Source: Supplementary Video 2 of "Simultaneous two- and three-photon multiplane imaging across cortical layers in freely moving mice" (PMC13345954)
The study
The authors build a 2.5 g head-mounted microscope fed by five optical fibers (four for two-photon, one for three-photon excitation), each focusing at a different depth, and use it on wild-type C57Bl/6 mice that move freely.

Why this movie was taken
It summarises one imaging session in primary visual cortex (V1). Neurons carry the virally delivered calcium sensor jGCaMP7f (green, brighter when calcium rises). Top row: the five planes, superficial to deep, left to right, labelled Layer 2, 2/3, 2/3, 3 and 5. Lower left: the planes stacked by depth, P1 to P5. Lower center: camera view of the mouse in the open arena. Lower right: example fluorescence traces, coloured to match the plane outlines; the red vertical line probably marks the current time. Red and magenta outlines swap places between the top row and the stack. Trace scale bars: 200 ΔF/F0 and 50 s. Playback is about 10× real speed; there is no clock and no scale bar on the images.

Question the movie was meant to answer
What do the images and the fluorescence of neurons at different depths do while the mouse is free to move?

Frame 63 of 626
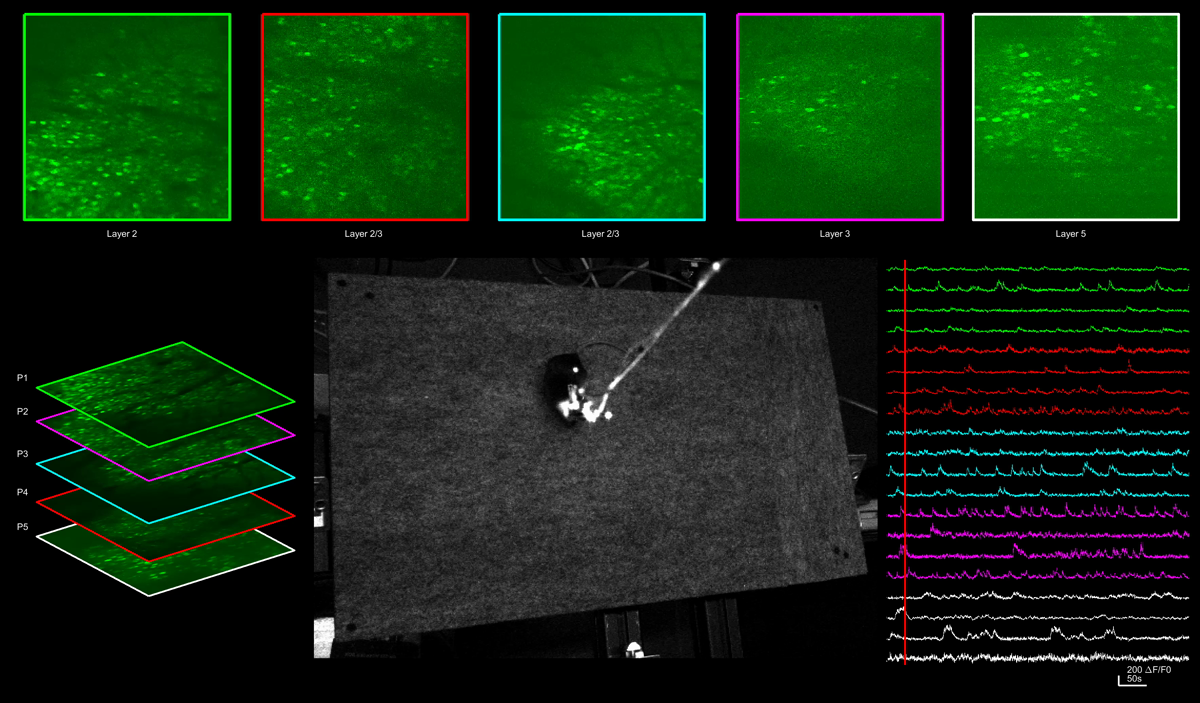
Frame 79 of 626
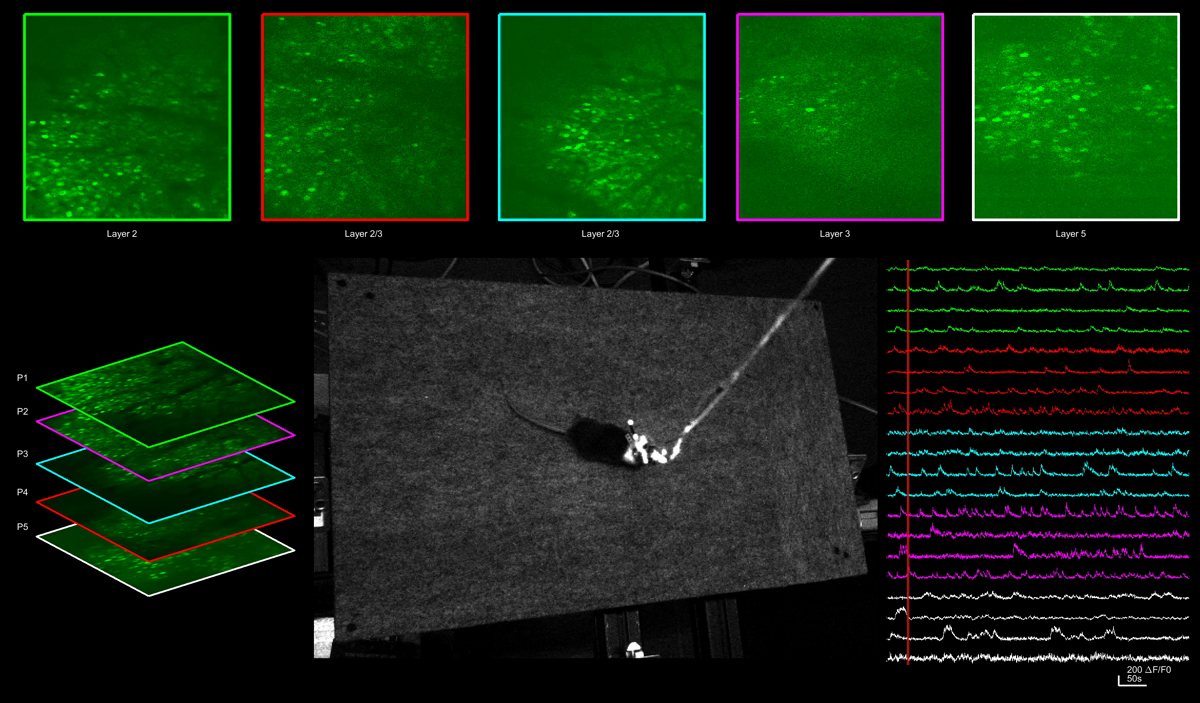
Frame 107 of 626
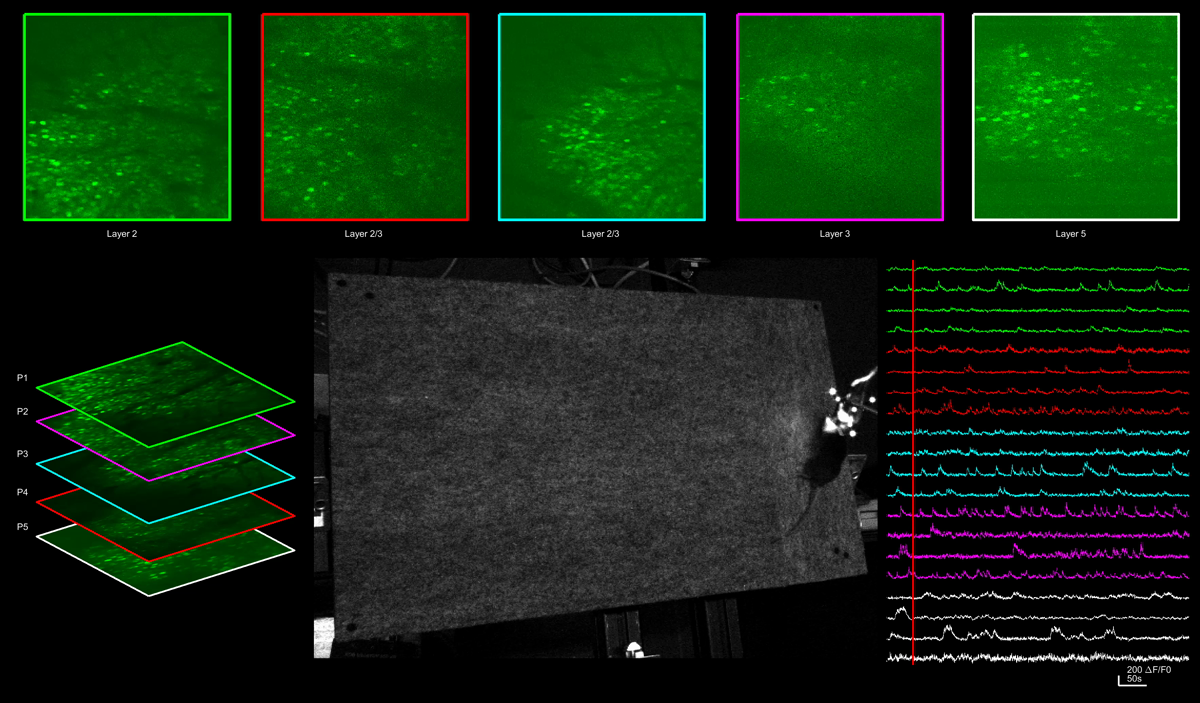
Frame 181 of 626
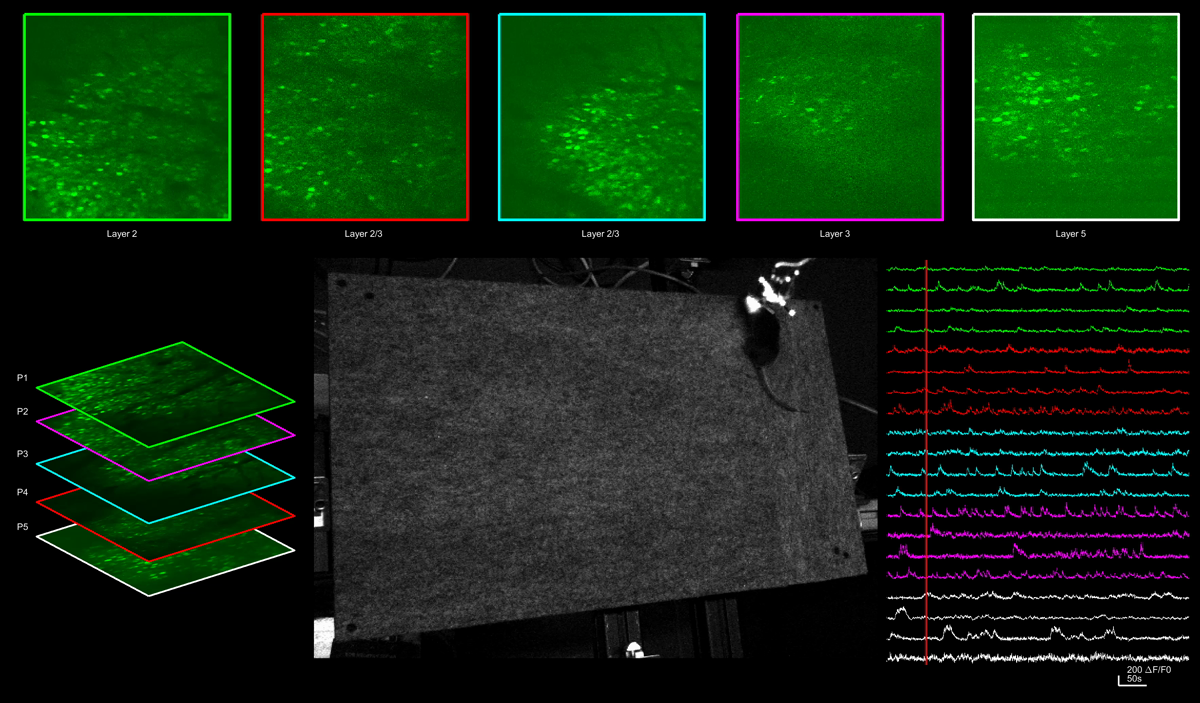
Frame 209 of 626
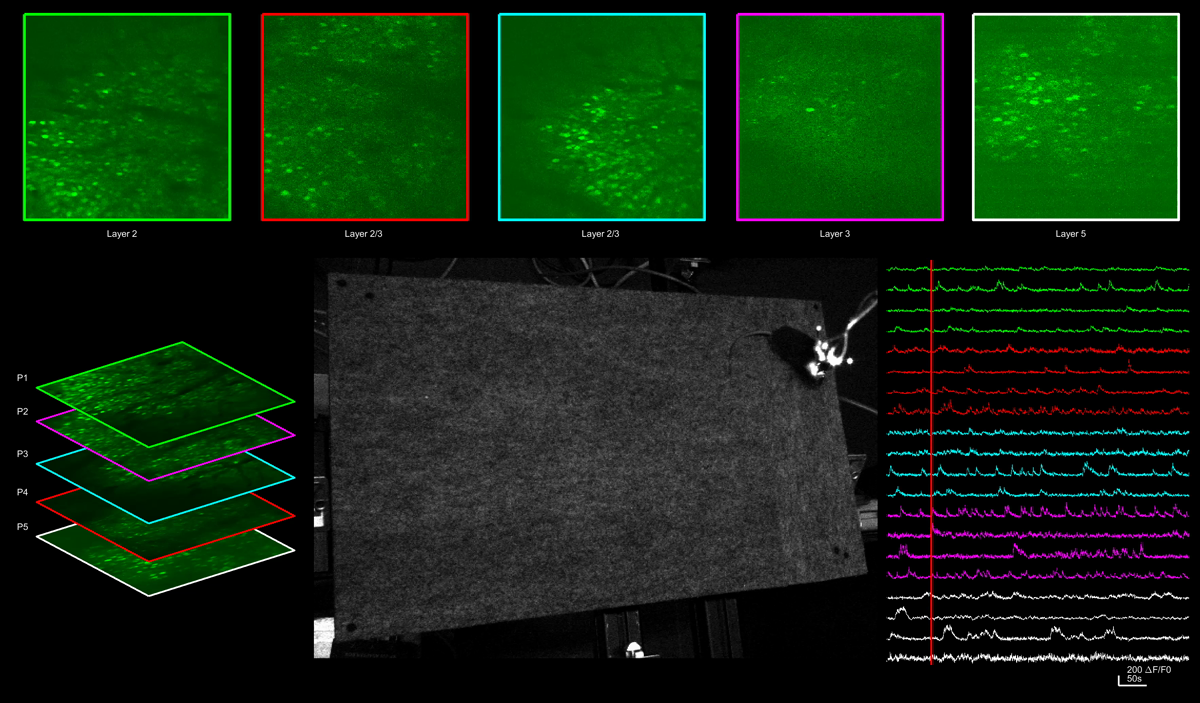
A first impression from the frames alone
Layer 5 cells hold plateau-like elevations for about 15 to 20 s, across changes of behaviour. Two different layer 5 cells stay high for 15 to 20 s (near frames 20 to 80 and 295 to 350), through edge visits, turns and crossings, and at least one rises again later. The sensor is known to clear within about a second after brief activity, so the cell itself probably keeps firing. The slow decline suggests tapering rather than a single burst. A persistent internal state, place or view preference, or repeated dendritic plateau-driven bursts are guesses. Strong sensor buffering in highly expressing cells could also lengthen the signal.

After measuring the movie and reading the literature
Deep visual-cortex cells stay bright for many seconds
In one movie of a freely moving mouse, 14 of 93 changing cells in the deepest imaged layer of its visual cortex stayed bright for a minute or more, against about 4 of 377 nearer the surface, but whether this is sustained firing, slow calcium clearance or partly focus drift cannot be settled.

Not tested: spikes, sensor level and link to behaviour. One proposed refutation, slow decay of events in the same cells, is partly met.

Two example layer 5 cells do stay bright for the time claimed. A movie frame is about a third of a second. The second white trace has one 20 s event; the third has four of 17-19 s and one of 7 s. A soma in the layer 5 image shows the third trace's sequence, but 9-13 s after the cursor, so pinning plateaus to turns or edge visits is unsafe.

Among somata I segmented, 14 of 93 active layer 5 cells hold an elevation of a minute or more, against about 4 of 377 in the other planes. Layer 5 events have a median width of 13 s against 7-9 s. This is one mouse and one session, with pooled events. The 15-20 s width itself is not special to layer 5: 13 of 14 other example traces contain some excursion at least 15 s wide.

The registered image does not shift, and noise has similar time structure in every plane. Focus drift is harder to dismiss. Layer 5 shows the largest slow trend; 6 of its 14 minute-long cells rise over 18-109 s; and neighbours change too at about half of the four steps tested. Stable texture outside active cells argues against gross drift, but I had no positive control for that test.

What does a plateau mean? The reader assumed clearance in about a second. The study's own decay constant is about 2 s, up to about 9 s, for selected brief events. The third trace's half-times are 3.7-13 s, falls are slower than rises, and even the shortest layer 5 events are longer than those in other planes. Slow clearance thus supplies part of the width. Sub-peaks, shorter events in the same cell and minute-long holds still favour continuing or repeated activity, at about 50%. Internal state, place, view and dendritic plateaus are guesses.

The movie appears to be the Fig. 2 session. That figure partly contradicts a layer 5 rule: ch5 rows look mostly brief, ch2 has long rows, and the plateau-bearing trace group is second of five, unlabelled. The sliding 200 s baseline may hide minute-long holds in these plots. Slow somatic signals in layer 5 are already known; only the duration count by plane is new (searches). Spike inference by plane on the deposited data, with brightness and focus controls, would decide it.

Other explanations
1. Slow clearance (sensor level, buffering, cell type) as main cause of 15-20 s events, about 30%. For: half-decays up to 13 s, slow falls, longer shortest events, brightness correlations. Against: 7 s event in w3, sub-peaks, minute-long holds.
2. Focus drift, including drift of the three-photon focus alone, as main cause, about 15%. For: plane 5 shows the largest first-to-last-quarter change (r = 0.83 vs 0.91-0.95), the largest slow trend and first component, the largest change of low-percentile image, slow rises in 6 of 14 long ROIs, and a separate tunable-lens stack setting its offset. Against: texture outside active ROIs stays 0.92-0.96, but this test had no positive control for drift. At steps, neighbours are near flat at about 2 of 4 sites tested, and at the other 2 they change in both directions by up to about 50 units, so this check is mixed.
3. Display or processing artefact, about 5%. Noise autocorrelation is equal and soma A follows w3. Clipping and cursor lag are real.
4. Larger or better isolated layer 5 somata: not testable here.

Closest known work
Nearest: PMC13345954 (source, opened): the same session plotted in Fig. 2, pooled tau about 2 s, L2/3 versus L5 onset timing in parietal cortex. Left as new: only a count of event durations by plane in one V1 movie.
PMC10089923 (passages opened): same sensor, freely moving V1, layers 4 and 6, lit versus dark activity; no event-duration comparison in the returned passages.
PMC6974354 (passages opened): awake V1 layer 5, GCaMP6s; calcium events slower in soma than dendrites. Supports a slow somatic signal; no tens-of-seconds plateaus in the returned passages.
PMC12045362 (passages opened): decay of related sensors slows with repeated activity, strongest for jGCaMP8f; cerebellar boutons.
Abstract openings only: PMC11281783 (cholinergic locomotion-state signal, layer 5 effect) and PMC4689513 (persistent firing after brief stimulus); leads, not tests.

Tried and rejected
The first trace digitisation used wrong row positions for several traces; a check replaced it, except for the clean trace picture and scale bar. 3 of 20 traces were not digitised (two green, one white). Matching traces to ROIs with free lag gave chance matches: w2 reaches 0.82-0.84 in planes 2, 4 and 5, so it has no secure soma. Soma A is accepted for w3 because several events match in sequence, although with wide lags another ROI scored higher (0.87 at a 42 px lag). Difference images for frames 20-80 did not find the w2 soma. Alignment with turns, edges or crossings was not attempted. The claim that step onsets are independent was withdrawn after recounting.

